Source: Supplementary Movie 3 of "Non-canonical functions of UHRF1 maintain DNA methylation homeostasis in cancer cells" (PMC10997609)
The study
The authors tag the endogenous UHRF1 and DNMT1 genes in human colorectal cancer cells with auxin-inducible degron tags plus fluorescent proteins, so that either protein or both can be rapidly removed, and ask how each contributes to maintaining DNA methylation.

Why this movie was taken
It is part of the basic characterisation of the tagged lines, to check how the tagged proteins behave in living cells. The cells are HCT116 UHRF1-AID/DNMT1-AID, carrying both tags. Green is mClover on UHRF1 (tag at the C-terminus); red is mRuby2 on DNMT1 (tag at the N-terminus). Single merged panel; Supplementary Movies 1 and 2 show the green and red channels separately. No auxin treatment is mentioned for this movie. Spinning-disk confocal, 60x oil objective, Z stacks of about 45 µm in 3 µm steps, 3D deconvolved; how the stack was turned into one image is not stated. One frame every 10 min for 20 h (121 frames). No clock or scale bar in the frames.

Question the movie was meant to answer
Where are the two tagged proteins in living cells, does their distribution change over time, and how do the two distributions compare?

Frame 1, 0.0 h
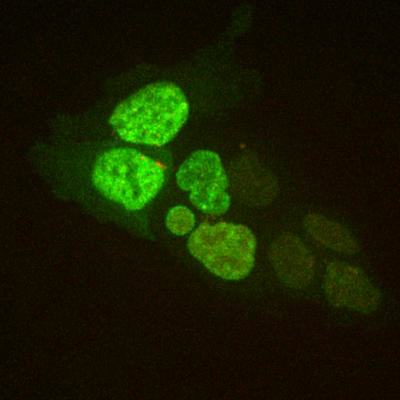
These HCT116 cells carry the two proteins that copy DNA methylation onto newly made DNA. In other work, UHRF1 recognises hemimethylated CpGs behind the replication fork, along with histone marks such as H3K9 methylation, and ubiquitinates PAF15 (mainly in early S) and histone H3 (mainly in late S), which recruits DNMT1 (PMC7060239). With both endogenous proteins tagged and no auxin treatment mentioned, the movie asks whether they occupy the same places and whether that changes as cells cycle.

At the start, the cells are a small interphase cluster with intact nuclei and no condensed chromosomes. UHRF1 is nuclear and finely grained, depleted from dark patches that are probably nucleoli; the two brightest cells also show faint cytoplasmic signal. Its level varies several-fold between nuclei, perhaps through cell-cycle stage, though clonal variation or depth could contribute.

DNMT1 is weaker but clearly nuclear, and its arrangement differs between cells. In the two UHRF1-bright nuclei it forms many fine speckles, which in the uppermost one already coincide partly with UHRF1-rich grain, as expected of early S phase. In the large nucleus below it is strongest and smooth, fitting G1 or G2. A lobed nucleus has little DNMT1 apart from a few specks. Brighter specks outside nuclei could be aggregates or autofluorescent vesicles. A small round body near the smooth nucleus shares its high, smooth DNMT1 and may be a micronucleus or a small nucleus.

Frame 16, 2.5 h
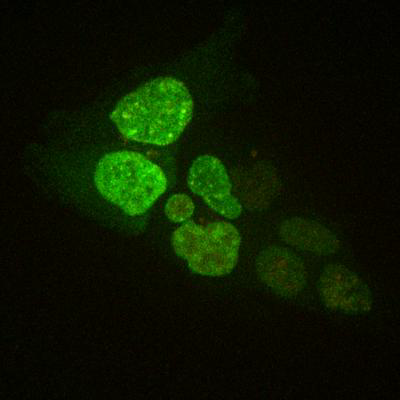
No cell divides in this interval, but UHRF1 changes its arrangement in the uppermost nucleus, where its fine grain gives way to discrete bright foci, building gradually from about 1.3 h. DNMT1 was already speckled there and partly overlapping UHRF1; its specks now grow brighter alongside the UHRF1 foci, so the two proteins condense together. In other work, both gather at replicating heterochromatin in mid-to-late S phase, so this cell is probably moving through S phase; without a PCNA marker, binding to condensed chromatin outside replication remains possible. In its bright neighbour the nucleolus-like gaps in UHRF1 become less distinct while DNMT1 stays finely speckled, an earlier stage, so the cells are not synchronised.

The lobed nucleus gains small DNMT1 spots from about 1 h, some matching UHRF1 spots, against a low nucleoplasmic DNMT1 level. Among the dim, UHRF1-low nuclei, the outermost has DNMT1 speckles by 0.8 h and its inner neighbour by about 2 h, without matching UHRF1 foci, while the third stays smooth.

The lobed nucleus narrows into two unequal lobes and the nucleus below becomes deeply indented, probably through cytoskeletal forces. The indented nucleus and its small round companion keep smooth DNMT1 and a similar balance of the two proteins, favouring a micronucleus of that cell.

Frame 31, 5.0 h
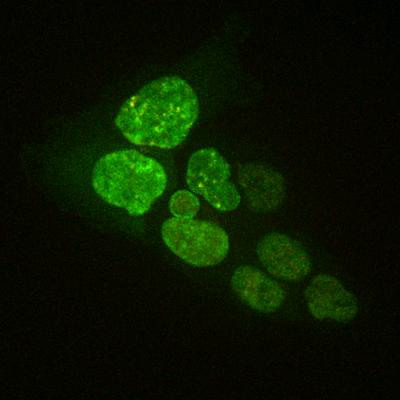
DNMT1 and UHRF1 concentrate more strongly at discrete shared sites in two nuclei. In the uppermost nucleus, many small double-labelled specks condense from about 3.7 h into fewer, sharper spots with a stronger DNMT1 contribution, several persisting at 5.0 h. The lobed nucleus brightens its double-labelled spots by 2.8–3.2 h and keeps them in both lobes. This fits maintenance methylation at mid-to-late-replicating heterochromatin, where UHRF1's ubiquitin marks would help recruit DNMT1, although post-replicative retention is also possible. The bright neighbour keeps fine DNMT1 speckles that only begin to coarsen by 5.0 h, along with small UHRF1-rich patches, an earlier stage of the same change.

The dim nuclei gradually gain UHRF1, which nearly doubles in the two inner ones. The last smooth one also turns its DNMT1 into fine speckles abruptly at about 3.2 h, so all three in that group now carry them, with little matching UHRF1 pattern. UHRF1 rises as cells leave G1 in other work, so they may be entering S phase, though DNMT1 loading on chromatin in late G1 is possible without a replication marker.

The indented nucleus relaxes into a smooth oval, confirming reversible deformation. Its DNMT1 stays smooth and weakens, and its small round companion stays against it, still consistent with a micronucleus. No cell divides.

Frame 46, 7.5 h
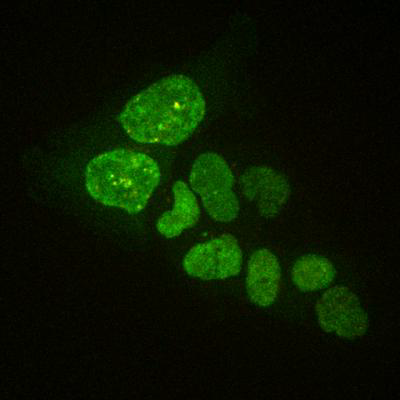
The cell with the indented nucleus and small round companion divides, showing how both proteins pass through mitosis. It is still in interphase at 5.8 h, has lost its nuclear boundary by 6.0 h, is in metaphase at 6.3 h and in anaphase at 6.5 h. Some UHRF1 marks the metaphase plate while the rest fills the cytoplasm; at anaphase it concentrates sharply on both chromosome masses. DNMT1 stays mostly diffuse through this, with at most a weak rise over chromosomes, then returns to both daughters between 6.7 and 7.2 h, spread smoothly. Binding of DNMT methyltransferases to mitotic chromosomes is reported elsewhere (PMC10113154), so a small bound pool is not excluded. The round body vanishes as the cell enters mitosis, supporting a micronucleus. A faint patch off the plate could be its chromatin, and from 7.0 h a small bulge appears on one daughter. The speck between the daughters may be a fragment or midbody remnant.

In the uppermost nucleus, double-labelled foci merge into fewer, larger ones, strongest around 6.3 h, then weaken. The lobed nucleus loses most foci by 7.5 h, probably entering G2. The bright neighbour coarsens its DNMT1 speckles into double-labelled foci by 7.0–7.5 h, supporting the earlier staging. These staggered changes favour transient recruitment during replication over permanent residence in heterochromatin.

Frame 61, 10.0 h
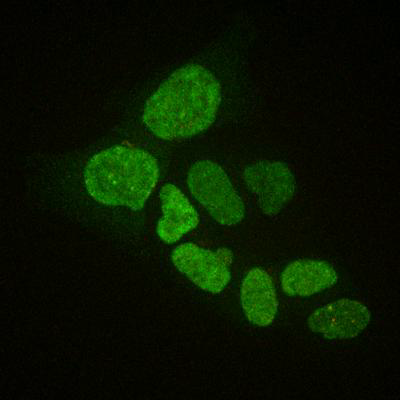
Replication-linked recruitment now switches off in the two large bright nuclei and probably begins to coarsen in another cell. The uppermost nucleus loses most of its large double-labelled foci by 8.3–8.7 h, keeps small ones to about 9.5 h and is nearly even at 10.0 h. Its neighbour follows: foci merge into a few larger ones at 8.0–8.3 h, persist to 9.3 h, then shrink to remnants. Both nuclei keep abundant UHRF1, so release and redistribution, rather than wholesale degradation, probably explain its loss of pattern as they approach G2. Their DNMT1 falls by about a third over the same hours while it holds steady in the oval nuclei nearby, so bleaching alone is unlikely to explain it; net DNMT1 loss is possible, although whether DNMT1 is degraded after S phase is disputed (PMC5828336). Meanwhile, the outermost low-UHRF1 nucleus gains a few DNMT1-rich spots by 9.5–9.7 h, suggesting recruitment does not need high total UHRF1.

The two daughters stay UHRF1-rich with smooth DNMT1, as expected early after division; the speck between them disappears. The small bulge on one daughter becomes a distinct round body from about 8.0 h: perhaps a re-formed micronucleus, though a nuclear bleb or the earlier body re-emerging is possible. The lobed nucleus smooths into an oval. No cell divides.

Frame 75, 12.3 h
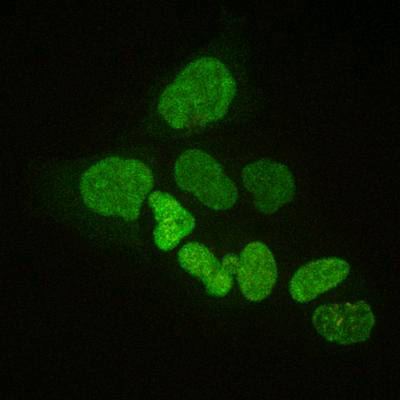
DNMT1 now breaks up into speckles in the two daughters, about four to five hours after they separated. In the daughter with the round companion, smooth DNMT1 becomes clearly speckled at 10.3–10.5 h; its sister follows abruptly at 11.3–11.5 h, so even sisters are not tightly synchronised. UHRF1 shows only faint matching mottling. The speckles fade a little but are still clear in both daughters at 12.3 h. In other work DNMT1 is nucleoplasmic in G1 and tethered during S phase (PMC12873607), so this probably marks entry into early S phase, though chromatin loading in late G1 is possible without a replication marker.

The outermost nucleus, still low in UHRF1, progresses from a few DNMT1-rich spots to many, with UHRF1 now clumping around them, consistent with advancing S phase. The two large nuclei lose their last foci by about 10.8 h and stay even, still fitting G2; their DNMT1 keeps falling, and the uppermost also becomes creased.

The round body becomes more sharply separated from its daughter, favouring a micronucleus over a bleb, although a thin connection cannot be excluded. DNMT1 brightens in it from about 10.2 h, close to the time its daughter becomes speckled, so it may share that cell's timing. No cell divides.

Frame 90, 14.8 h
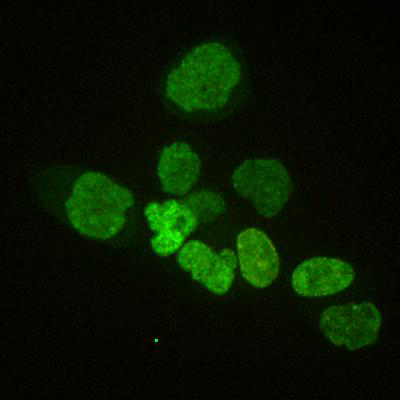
A second cell now divides, probably the formerly lobed one, which fits its proposed G2 state, since its last foci faded more than five hours earlier. Its nucleus rounds up by 13.2 h. By 13.5–14.0 h UHRF1 has spilled through a large, spherical mitotic cell, with only faint enrichment centrally. The dimming probably reflects dilution after nuclear envelope breakdown. UHRF1 concentrates on chromatin at 14.2 h and fills two daughter nuclei by 14.5–14.8 h; the dimmer one may lie at another depth. This cell holds too little DNMT1 to tell whether any sits on the chromosomes.

The outermost nucleus nears the end of its recruitment cycle: its foci coarsen into a few large double-labelled patches by 13.7–14.3 h and largely disperse by 14.8 h, about five hours after they appeared. A nearby DNMT1-rich oval nucleus, whose fine speckling had faded, instead gains small spots, perhaps as its heterochromatin begins to replicate. The earlier daughters stay UHRF1-rich and their DNMT1 dims, but its fine speckling persists in both, over three hours after it appeared, as a continuing early S phase would predict.

The uppermost cell's spread cytoplasm contracts into a halo around its intact nucleus by 14.8 h, suggesting rounding before mitosis.

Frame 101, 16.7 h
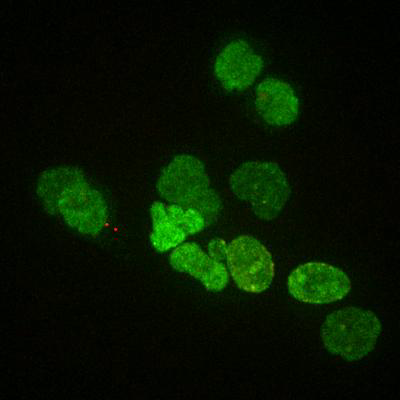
The two large bright cells now divide almost together, strengthening their proposed G2 state, about five hours after their last double-labelled foci faded. The uppermost cell releases UHRF1 through its rounded cytoplasm by 15.0–15.2 h, enriches it in a central chromosome region by 15.7 h and has separate daughters by 16.0 h. Its neighbour is round and diffuse from 15.3 to 15.8 h, in anaphase with UHRF1 on both chromosome masses at 16.0 h, and has two daughter nuclei by 16.7 h. UHRF1 thus repeatedly reloads chromatin around anaphase, probably as mitotic restraints on binding are reversed. DNMT1 has fallen too low in both cells to judge its chromosome binding; the brighter specks travelling with them are probably cytoplasmic aggregates or vesicles.

The DNMT1-rich oval nucleus builds more distinct double-labelled foci, and the adjacent oval gains UHRF1-rich patches with DNMT1 spots, mainly peripherally, from about 16.0 h. Both are probably advancing through S phase. The low-UHRF1 nucleus beside the formerly lobed cell, now nearly without DNMT1, gains several UHRF1 foci by 16.2–16.7 h, only a few with faint DNMT1 spots. The formerly lobed cell's daughters enlarge without clear foci, fitting G1. The round companion overlaps its daughter, then separates again by 16.3 h, still favouring a micronucleus.

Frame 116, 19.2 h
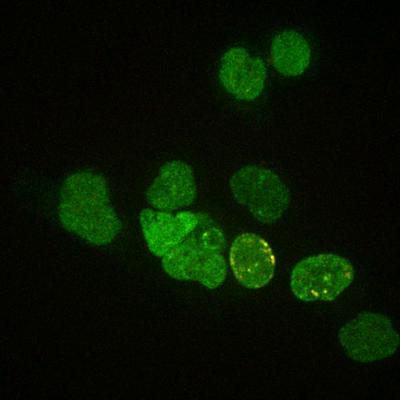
DNMT1 and UHRF1 recruitment reaches its late, coarse stage in the two neighbouring oval nuclei. In the DNMT1-rich one, double-labelled foci gather at the nuclear rim from 17.0–17.5 h and become large peripheral patches by 18.3–18.7 h. The adjacent oval starts with small rim and interior spots, then forms fewer, stronger patches by 18.7–19.2 h. In other work, heterochromatin at the nuclear edge replicates late, so both cells are probably in mid-to-late S phase. The DNMT1-poor nucleus near the formerly lobed cell's daughters instead keeps a few bright UHRF1 foci with almost no DNMT1, so UHRF1 can stay clustered alone, although its DNMT1 level is too low for weak recruitment to show.

The round companion, ring-like in UHRF1 from about 17.5 h, carries one or more DNMT1 spots from then on, one clearly double-labelled at 19.2 h. It pulls away from the oval, further favouring a micronucleus, and may recruit the machinery to its own chromatin, but which cell owns it is unclear.

The recently divided bright cells' daughters lack coarse foci, fitting G1, but one of the uppermost pair gains fine DNMT1 speckles at 19.0–19.2 h, about three hours after separating. The most lobulated nucleus smooths as its lobes merge, and its UHRF1 dims slightly. The outermost nucleus stays even, over four hours after its foci dispersed, without dividing. No other cell divides.

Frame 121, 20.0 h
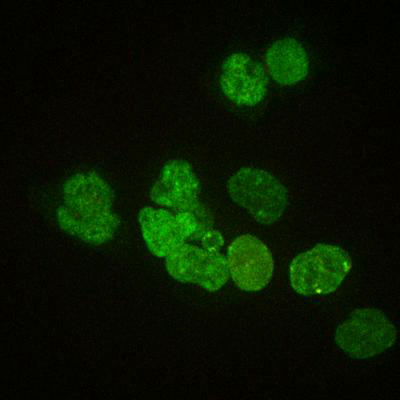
DNMT1 and UHRF1 recruitment switches off in the DNMT1-rich oval, as expected when late-replicating heterochromatin is finished. Its rim foci thin out from 19.3 h, only a few remain at 19.7 h, and both proteins are nearly even by 20.0 h, about five hours after spots first appeared. That matches the outermost nucleus. DNMT1 remains plentiful there, favouring release from chromatin over degradation. The adjacent oval follows slightly later: its large double-labelled patches peak around 19.3–19.5 h, then shrink to a couple of remnants with less DNMT1. UHRF1 stays clumped, so it may linger after DNMT1 leaves.

One daughter of the uppermost cell becomes mottled for both proteins, its weak DNMT1 now clearly speckled, and their patterns begin to coincide; its sister stays even. The neighbour's daughters and one formerly lobed daughter show the same change more faintly. Three to five hours after these divisions, this resembles the delay before DNMT1 speckled in the first pair of daughters, probably late G1 or entry into S phase. The near-simultaneous onset in unrelated cells leaves a small focus contribution possible.

The round companion keeps its UHRF1-rich rim, separates further from the nuclei and still carries DNMT1 spots, some on UHRF1-rich rim sites, to 20.0 h. This supports a micronucleus that recruits both proteins, though spots alone do not show replication. No cell divides.

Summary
UHRF1 and DNMT1 copy methylation onto new DNA. In other work, UHRF1 recognises hemimethylated CpGs and its ubiquitin marks help recruit DNMT1. Here both proteins are mostly nuclear in interphase and gather temporarily at shared foci in unsynchronised cells. In the uppermost nucleus, DNMT1 is finely speckled and partly overlaps UHRF1 from the start; the two sharpen together from 3.7 h, coarsen by 6.3 h and fade by about 9.8 h. Its neighbour follows roughly one to two hours later. The outermost nucleus runs the coarse sequence at 9.5–15.0 h and a DNMT1-rich oval at about 14.8–20.0 h, each taking about five hours. Small foci giving way to large, often peripheral patches, then dispersal, fit mid-to-late S phase, although nothing marks replication directly.

Four cells divide: at 6.0–6.7 h, 13.5–14.8 h and two at 15.0–16.7 h. UHRF1 spreads through the mitotic cell, with some on chromosomes, then concentrates on the separating chromatin. DNMT1 stays mostly diffuse in the first division and re-enters the daughters by 7.2 h, smooth; in the others it is too faint to judge. Three dividing cells had lost their foci five to six hours before mitosis, consistent with G2.

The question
Both proteins are nuclear in interphase, and both redistribute over time, between smooth or nearly even (the first dividing cell before 6 h; large nuclei at 12.3 h) and focal (5.0 h; ovals at 18.3–19.5 h). Their distributions overlap most at the coarse foci but are not identical. DNMT1 can speckle with little matching UHRF1 (outer nuclei at 0.8–4 h, first daughters from 10.3 h), UHRF1 can cluster with almost no DNMT1 (a DNMT1-poor nucleus at 17–20 h), the ratio differs between cells, and only UHRF1 clearly concentrates on mitotic chromatin (6.5, 14.2, 16.0 h).

The movie answers location and change clearly, and the comparison largely. DNMT1 is weak and its total signal falls by more than half, partly perhaps by bleaching, so its absence from mitotic chromatin is uncertain. Stacked nuclei or combined depths could create false overlap. Cell-cycle stage is inferred from foci and divisions, and the sample is one small cluster.

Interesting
First, DNMT1 changes from smooth to finely speckled within about half an hour in both first daughters, four to five hours after division, and much the same appears in outer nuclei by 0.8–3.2 h, long before their coarse foci. This may be early S phase, or loading in late G1: in two outer nuclei, 14–18 h from speckling to switch-off would be a long S phase. The change is clear, its meaning uncertain. Image a PCNA marker alongside, and degrade UHRF1 alone in a UHRF1-AID line with DNMT1 labelled to see whether fine and coarse patterns both need it.

Second, the outermost nucleus completes a focal cycle with low total UHRF1. Local recruitment may matter more than abundance. The foci are clear, but depth affects brightness. Calibrate single-cell levels, titrate UHRF1 with graded auxin and measure methylation.

Third, a probable micronucleus disappears at mitosis, a similar body forms on one daughter from 7.0–8.0 h, gains DNMT1 as that daughter becomes speckled, and carries DNMT1 spots, some with UHRF1, from 17.5 to 20.0 h. It may recruit maintenance proteins to its own chromatin. Its identity is moderately supported, replication there weakly. Combine DNA and lamin labels with EdU and single-micronucleus methylation measurements.

